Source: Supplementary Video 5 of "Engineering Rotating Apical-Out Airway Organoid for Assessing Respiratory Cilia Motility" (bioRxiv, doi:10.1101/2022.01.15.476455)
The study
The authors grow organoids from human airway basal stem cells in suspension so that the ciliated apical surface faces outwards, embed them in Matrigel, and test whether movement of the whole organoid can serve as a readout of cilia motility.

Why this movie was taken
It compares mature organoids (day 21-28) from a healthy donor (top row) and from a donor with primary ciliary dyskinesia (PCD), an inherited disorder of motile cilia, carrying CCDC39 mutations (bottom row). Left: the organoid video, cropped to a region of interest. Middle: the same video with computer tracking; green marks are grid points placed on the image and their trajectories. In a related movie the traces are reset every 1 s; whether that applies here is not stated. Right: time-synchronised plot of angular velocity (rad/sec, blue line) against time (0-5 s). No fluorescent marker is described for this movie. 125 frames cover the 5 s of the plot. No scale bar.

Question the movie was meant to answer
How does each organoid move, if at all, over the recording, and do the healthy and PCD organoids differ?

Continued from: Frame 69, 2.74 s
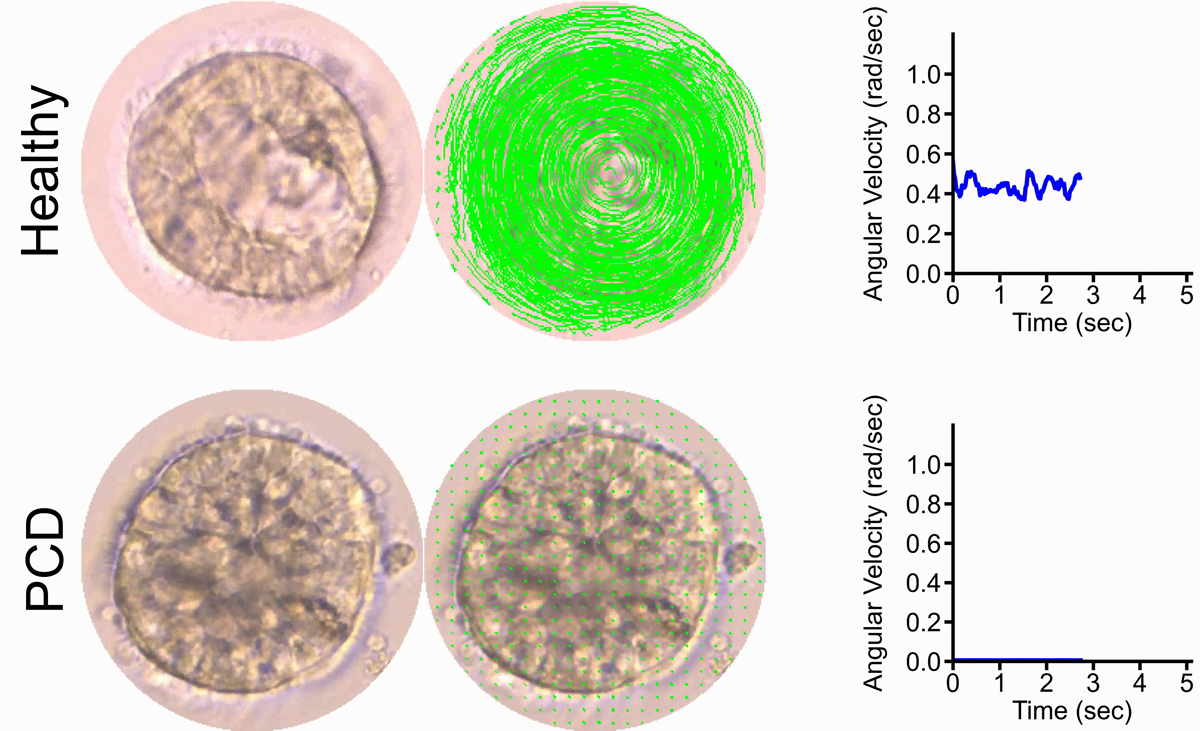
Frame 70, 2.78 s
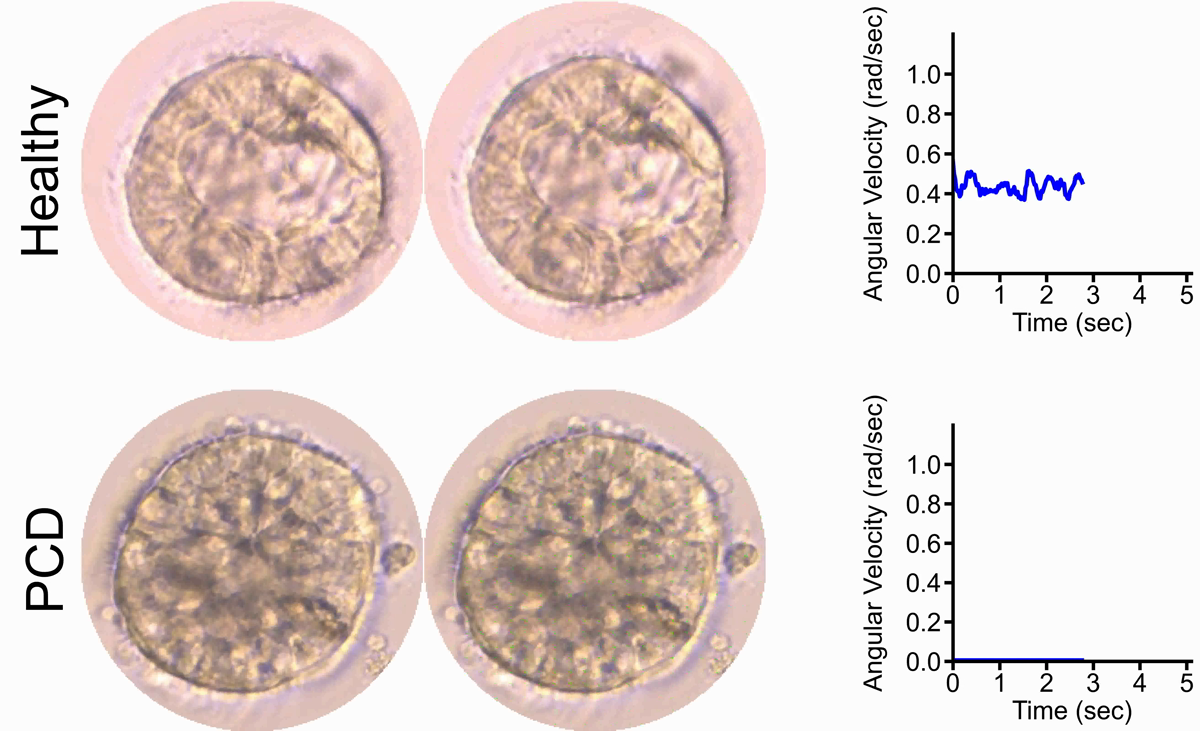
The healthy organoid keeps spinning counterclockwise under ciliary torque, by about 23° in this single step: the dark patch at the cavity edge climbs while the dark spot in the opposite lower wall sinks toward the lower margin. Its cavity changes from a blurred, pointed space to a broad one with a sharp inner border. Columnar cell borders and a rounded body, perhaps a swollen secretory cell or small cyst, come into focus in the lower wall. Epithelium is unlikely to remodel this much in one frame, so a tilted spin has more likely brought another section into focus.

All three large jumps coincide with track resets, about 0.93 s apart, while plotted speed here only slips from about 0.48 to 0.45 rad/sec. This strengthens the case for skipped frames over a burst of ciliary force.

The PCD organoid is unchanged even across this reset: any ciliary beating still produces no detectable turn.

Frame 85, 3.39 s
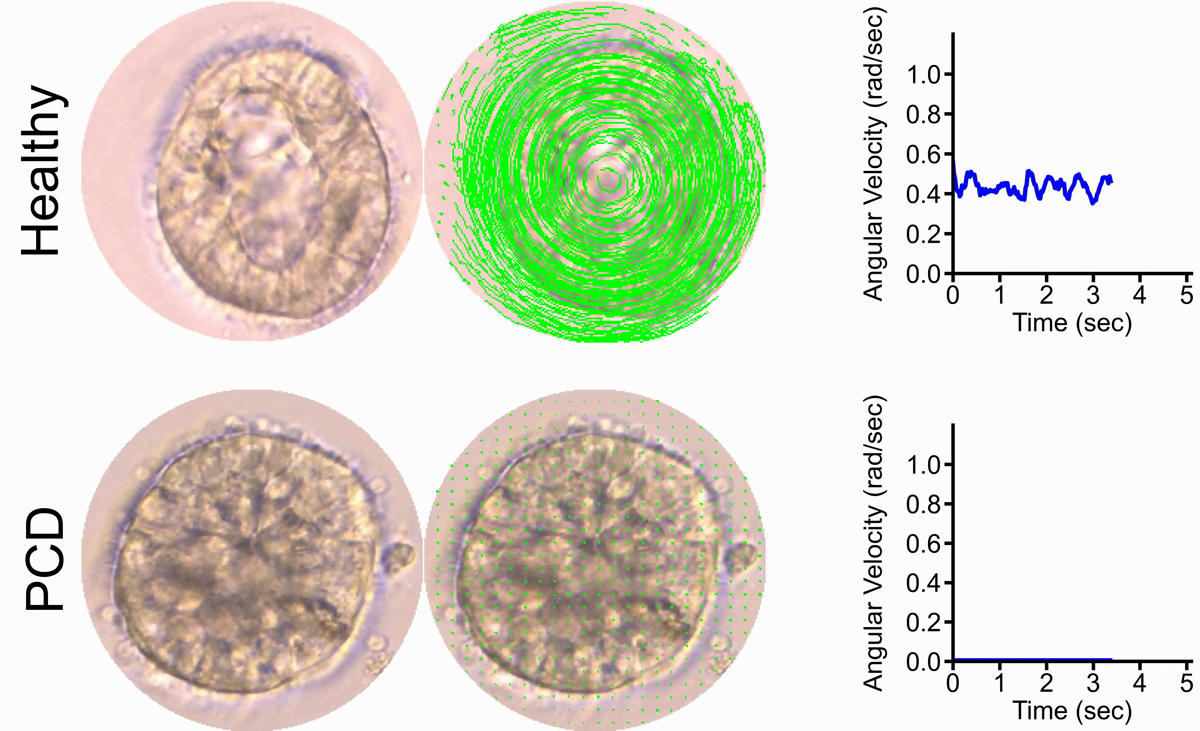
The healthy organoid's cilia keep supplying a net counterclockwise torque. A dark patch of wall moves from the lower margin up the flank, and the cavity turns by a little over 100°. Averaged over several frames the turn is nearly even, about 7° per frame in both the first and second half, whereas the plot drops to about 0.36 near 3.0 s and recovers to about 0.47 rad/sec. That dip therefore has no visible counterpart and is weak evidence for a real change in gel drag or ciliary drive; tracking error as the oval ball swings upright and shifts sideways may explain it.

The cavity narrows gradually from a broad space to an upright oval as the ball turns. That fits a tilted spin passing different sections through focus, as I suggested at 2.78 s, better than epithelial remodelling. Tracks stay concentric about nearly the same centre, so the torque pattern is stable. The visible turn is about seven times the 15° the plot predicts.

The PCD organoid's tracked points remain dots, showing no detectable rotation.

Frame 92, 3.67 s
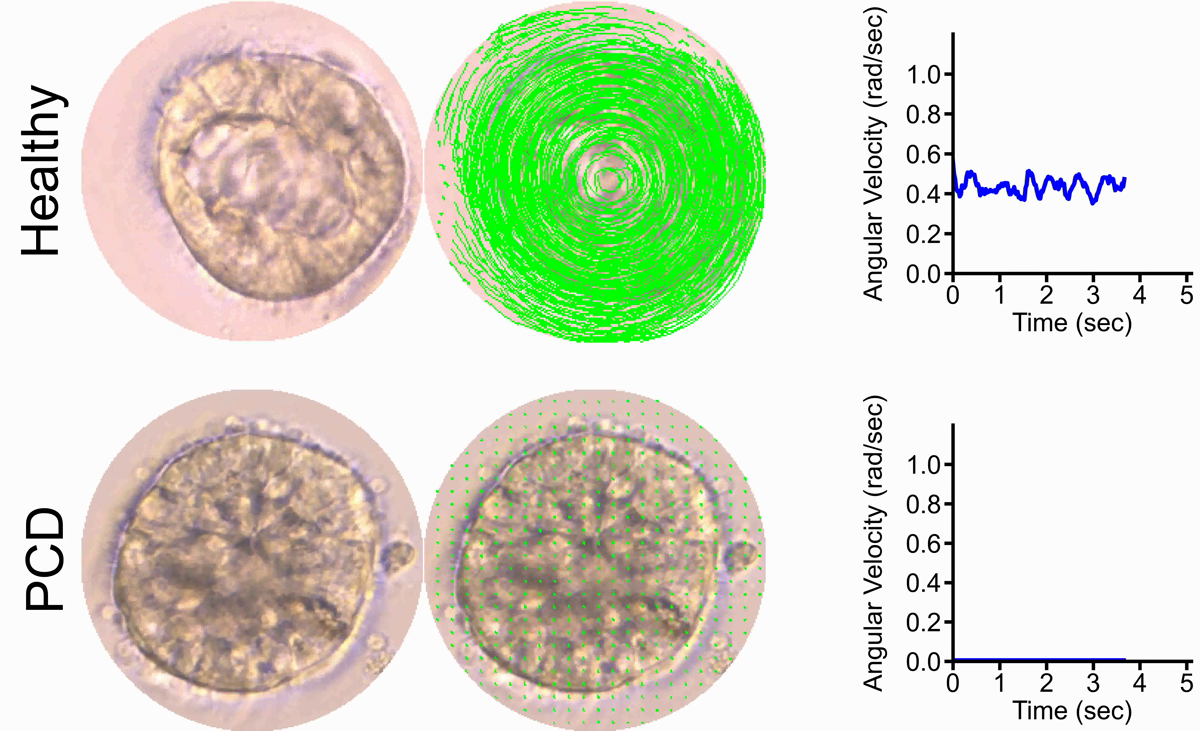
The healthy organoid's cilia keep driving it counterclockwise. The long axis of its cavity tips from nearly upright to nearly lying flat, a turn of about 60°. Two dark patches on opposite sides of the wall move with it, one climbing its flank and the other sinking. The cavity stays a recognisable oval throughout, so this is one of the cleaner angle estimates: about 8° per frame, supporting near-rigid rotation.

The plot dips to about 0.42, then recovers to nearly 0.48 rad/sec. The visible steps alternate between about 5° and 11°, as they do throughout; one being twice the other suggests frames dropped unevenly in the movie, not an organoid that hesitates and surges.

The visible turn is roughly eight times the 7° the plot predicts. With a guessed 50 µm radius, the plotted value means a rim speed near 20 µm/s, while the apparent speed would need nearly 200 µm/s. Mucus at the rim of human bronchial cultures can be carried at about 200 µm/s [PMC5799192], so even the faster value is not beyond cilia in free fluid, although gel drag should lower it. Speed alone cannot show whether playback is fast.

The PCD organoid still shows no detectable rotation.

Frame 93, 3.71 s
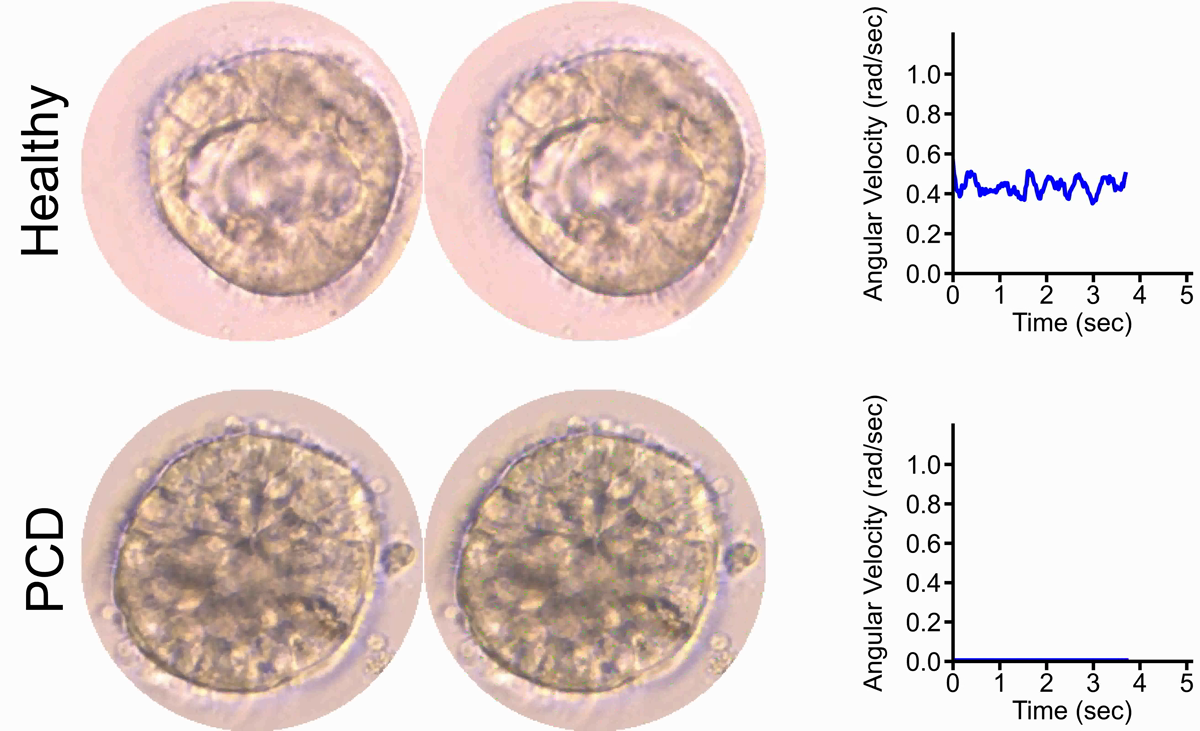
The healthy organoid is still driven counterclockwise by its cilia: its cavity, tipped at the previous moment, now lies nearly flat, a turn of roughly 20° in one step. Unlike at 2.78 s, the cavity keeps much the same oval outline and the wall turns with it, so direction and angle can be read across a track reset. The plotted speed rises only from about 0.48 to 0.5 rad/sec, while the turn is two to three times the usual 7-9° per frame. Frames missing at the reset therefore remain likelier than a burst of ciliary force.

Fine hair-like projections, probably cilia, line the lower margin, while the neighbouring lower flank looks smooth. This may mean patchy ciliation, which could still supply net torque if beat directions align, but cilia out of focus or beating too fast to resolve could look absent.

The PCD organoid and its attached bodies stay fixed across the reset, with velocity near zero.

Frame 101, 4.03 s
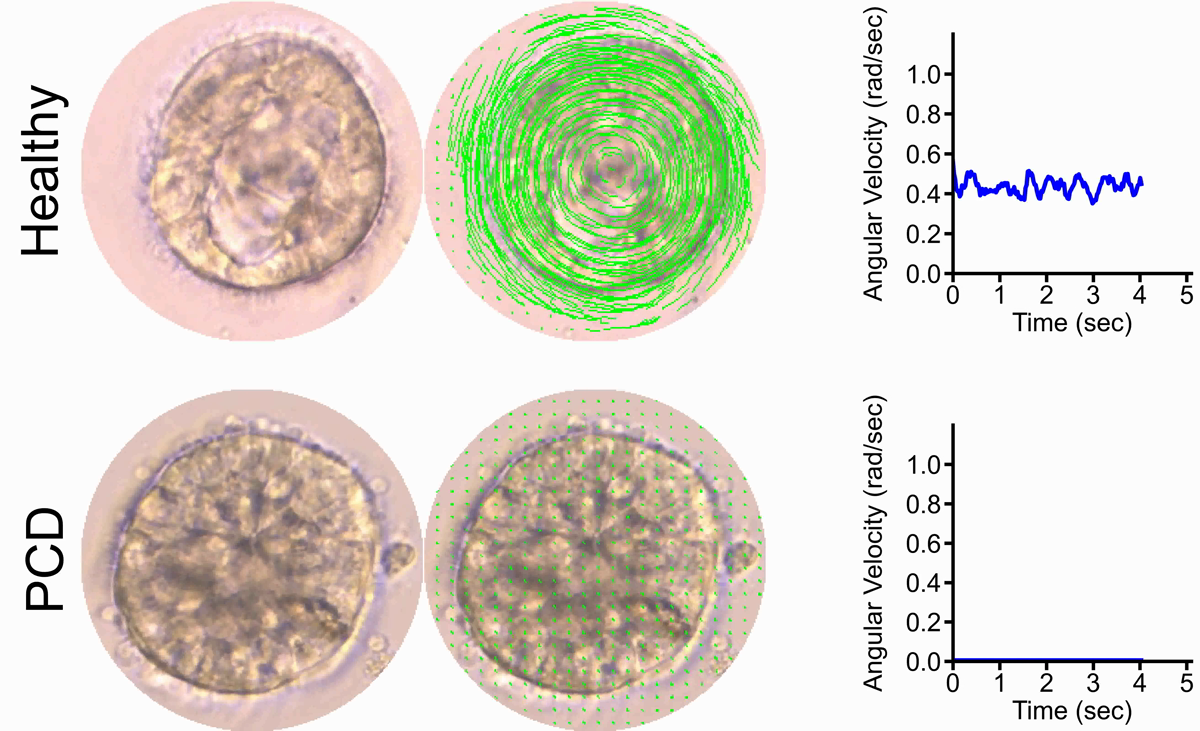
Cilia keep the healthy organoid turning counterclockwise. The pale end of its cavity swings from the flank toward the lower margin, roughly 60° at about 7-8° per frame, and the wall moves with it. The plot stays between about 0.43 and 0.5 rad/sec, predicting only 8-9°, so the mismatch remains about sevenfold. The oval ball again swings its long axis upright and shifts sideways, while the cavity narrows gradually. Repeating that posture without stalling suggests the gel pocket guides a wobbling spin more than it blocks it.

The smooth stretch of lower flank seems to travel with the turn toward the lower margin, where hair-like projections had been. If it is the same stretch, the gap belongs to the epithelium, which favours patchy ciliation over fixed optical shading. Focus changes could still hide cilia there.

The PCD organoid's tracked points remain dots and its velocity near zero, with no detectable net torque.

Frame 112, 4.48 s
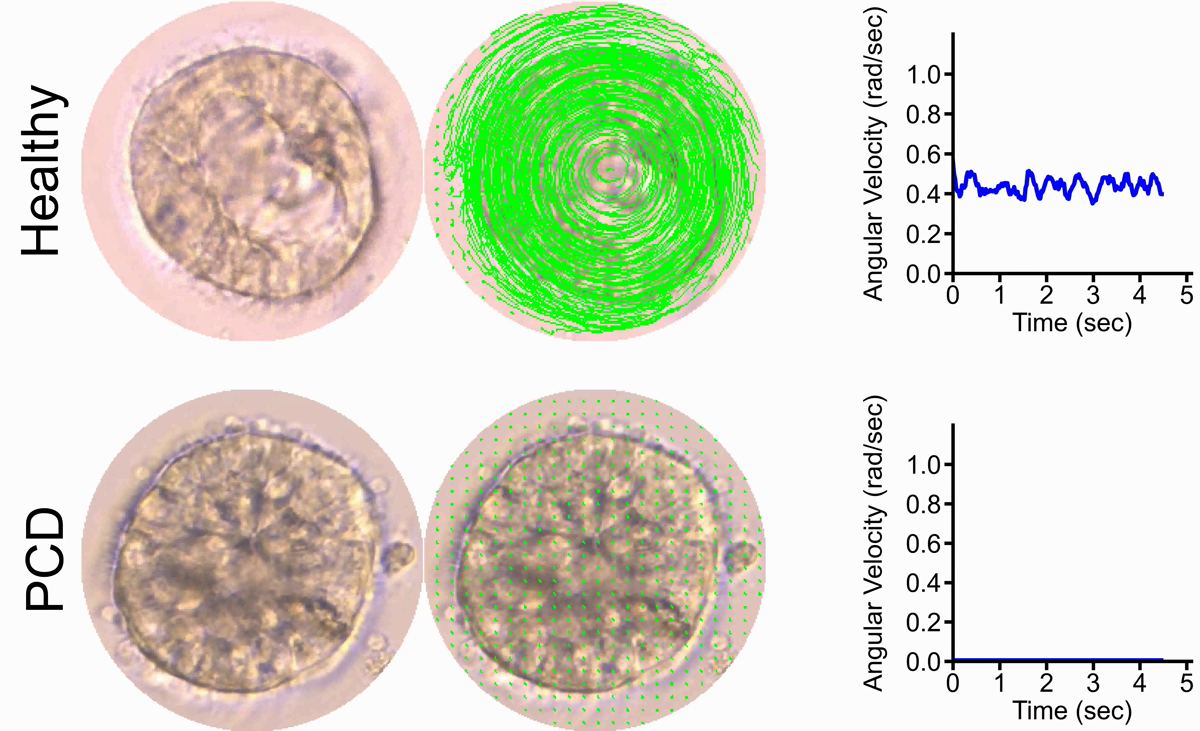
The healthy organoid's cilia keep turning it counterclockwise: the pale end of its cavity passes the lower margin and climbs the opposite flank, about 70-80° at roughly 7° per frame. The oval ball tips its long axis over as it slides sideways.

A bright cavity structure beside a dark patch of wall comes into focus again, matching the pair seen at 0.93 and 2.74 s. Three appearances about 1.8 s apart mean one apparent revolution each, so the axis has held its tilt through repeated turns. The plotted speed would need about 14 s per revolution, making playback roughly eightfold fast if the axis is right.

Rotation looks slower at first and then quicker, and the plot dips near 0.4, recovers to 0.5 and falls back to 0.4 rad/sec while the turn is still quick. The two do not run in parallel, and uneven frame sampling can mimic such changes, so shape-dependent gel drag is possible here but not shown.

The PCD organoid still shows no detectable rotation.

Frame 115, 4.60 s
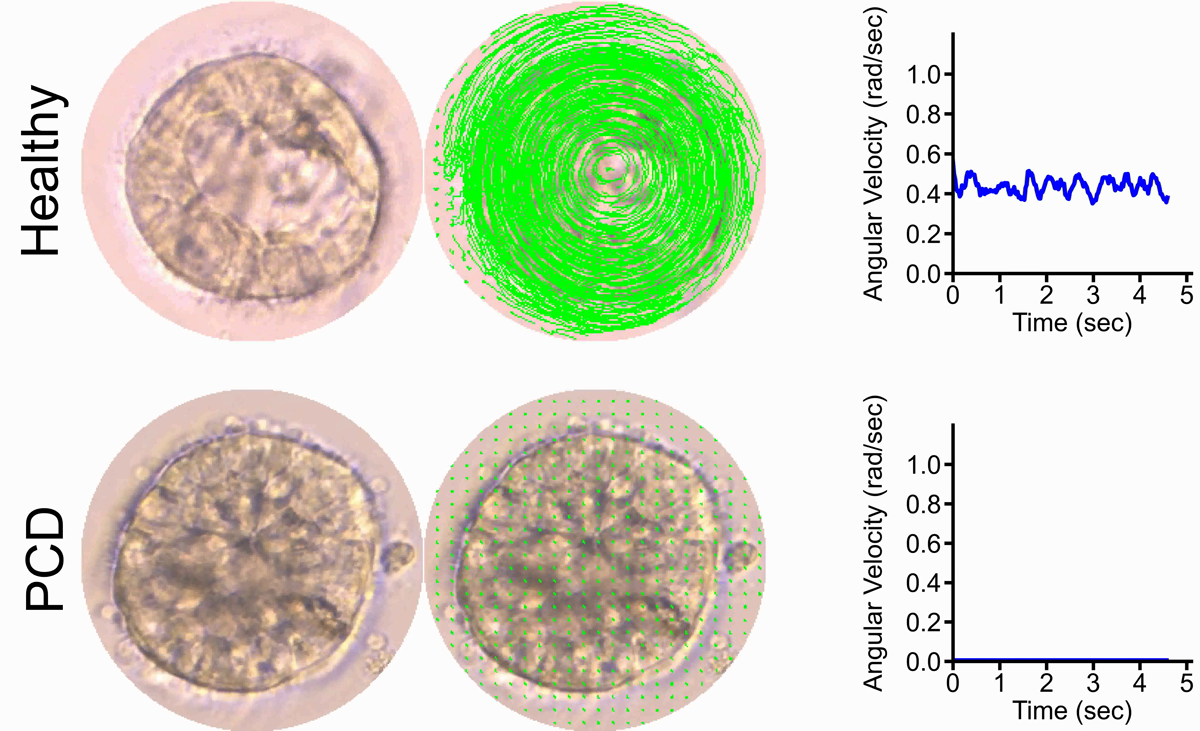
The healthy organoid's cilia keep supplying counterclockwise torque. A dark patch at the cavity edge climbs the flank while paired dark spots in the opposite wall sink, both by about 20-25°, or 7-8° per frame. Opposite sides turning equally fits a near-rigid shell.

Those spots come to lie in a rounded body, perhaps a swollen secretory cell or small cyst, as columnar cell borders sharpen in the lower wall. This resembles the view at 2.78 s, again about 1.8 s earlier, but now it emerges gradually without a track reset. A tilted spin bringing another section into focus is therefore a stronger explanation, and remodelling a weaker one.

The plot reaches about 0.36 and edges up to 0.38 rad/sec, whereas it read 0.45-0.48 in the similar posture at 2.78 s. Plotted speed therefore does not simply follow posture, as it should if drag on the oval outline set it; variable gel contact, ciliary drive or tracking error could contribute.

The PCD organoid still shows no detectable rotation.

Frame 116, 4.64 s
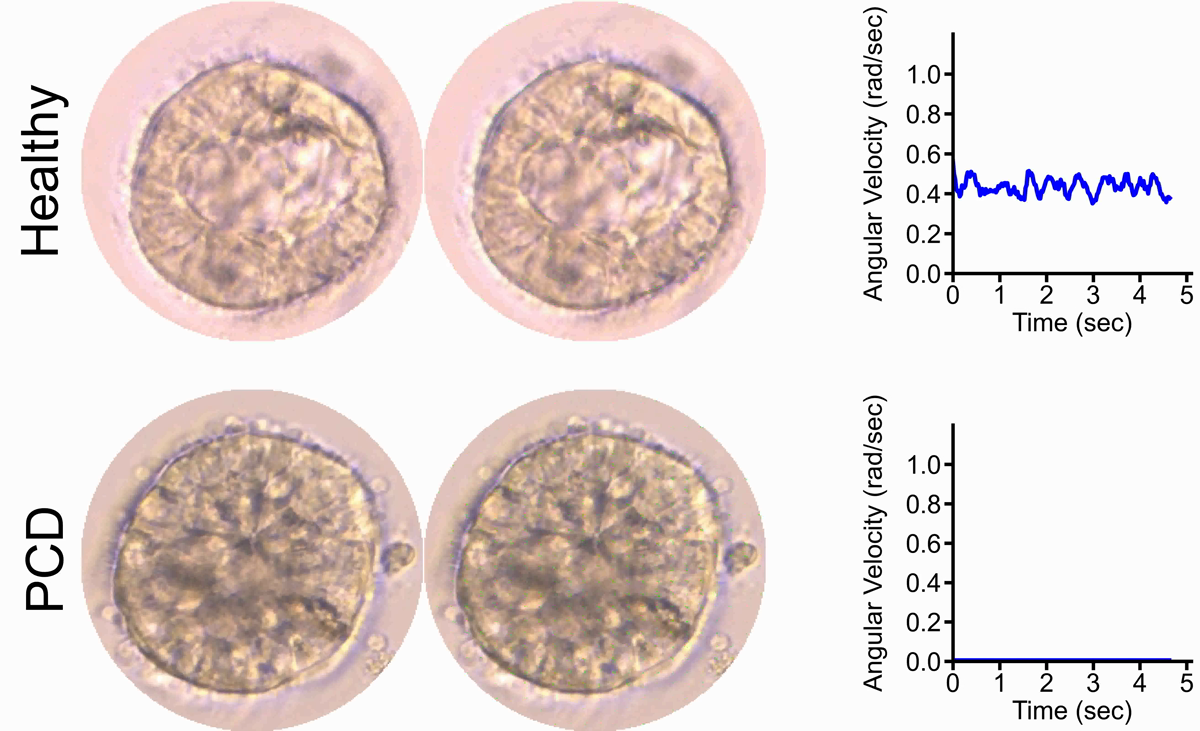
The healthy organoid is still spinning counterclockwise under ciliary torque. The dark spot in its lower wall swings about 25° toward the lower margin in one step, with the dark patch at the cavity edge and the columnar cells turning alongside, as in a near-rigid shell. The plotted speed stays near 0.38 rad/sec, so this is again no recorded burst of ciliary force. It is the fifth large jump to coincide with a track reset, and more than three times the usual step, as a few skipped frames would give.

The cavity is broad with a sharp inner border above columnar cells, much as at 2.78 s, supporting about one apparent revolution per 1.8 s about a steady tilted axis. A blurred dark body just outside the wall barely follows, consistent with slip between epithelium and the surrounding gel.

The PCD organoid and its attached bodies remain fixed, even across this reset.

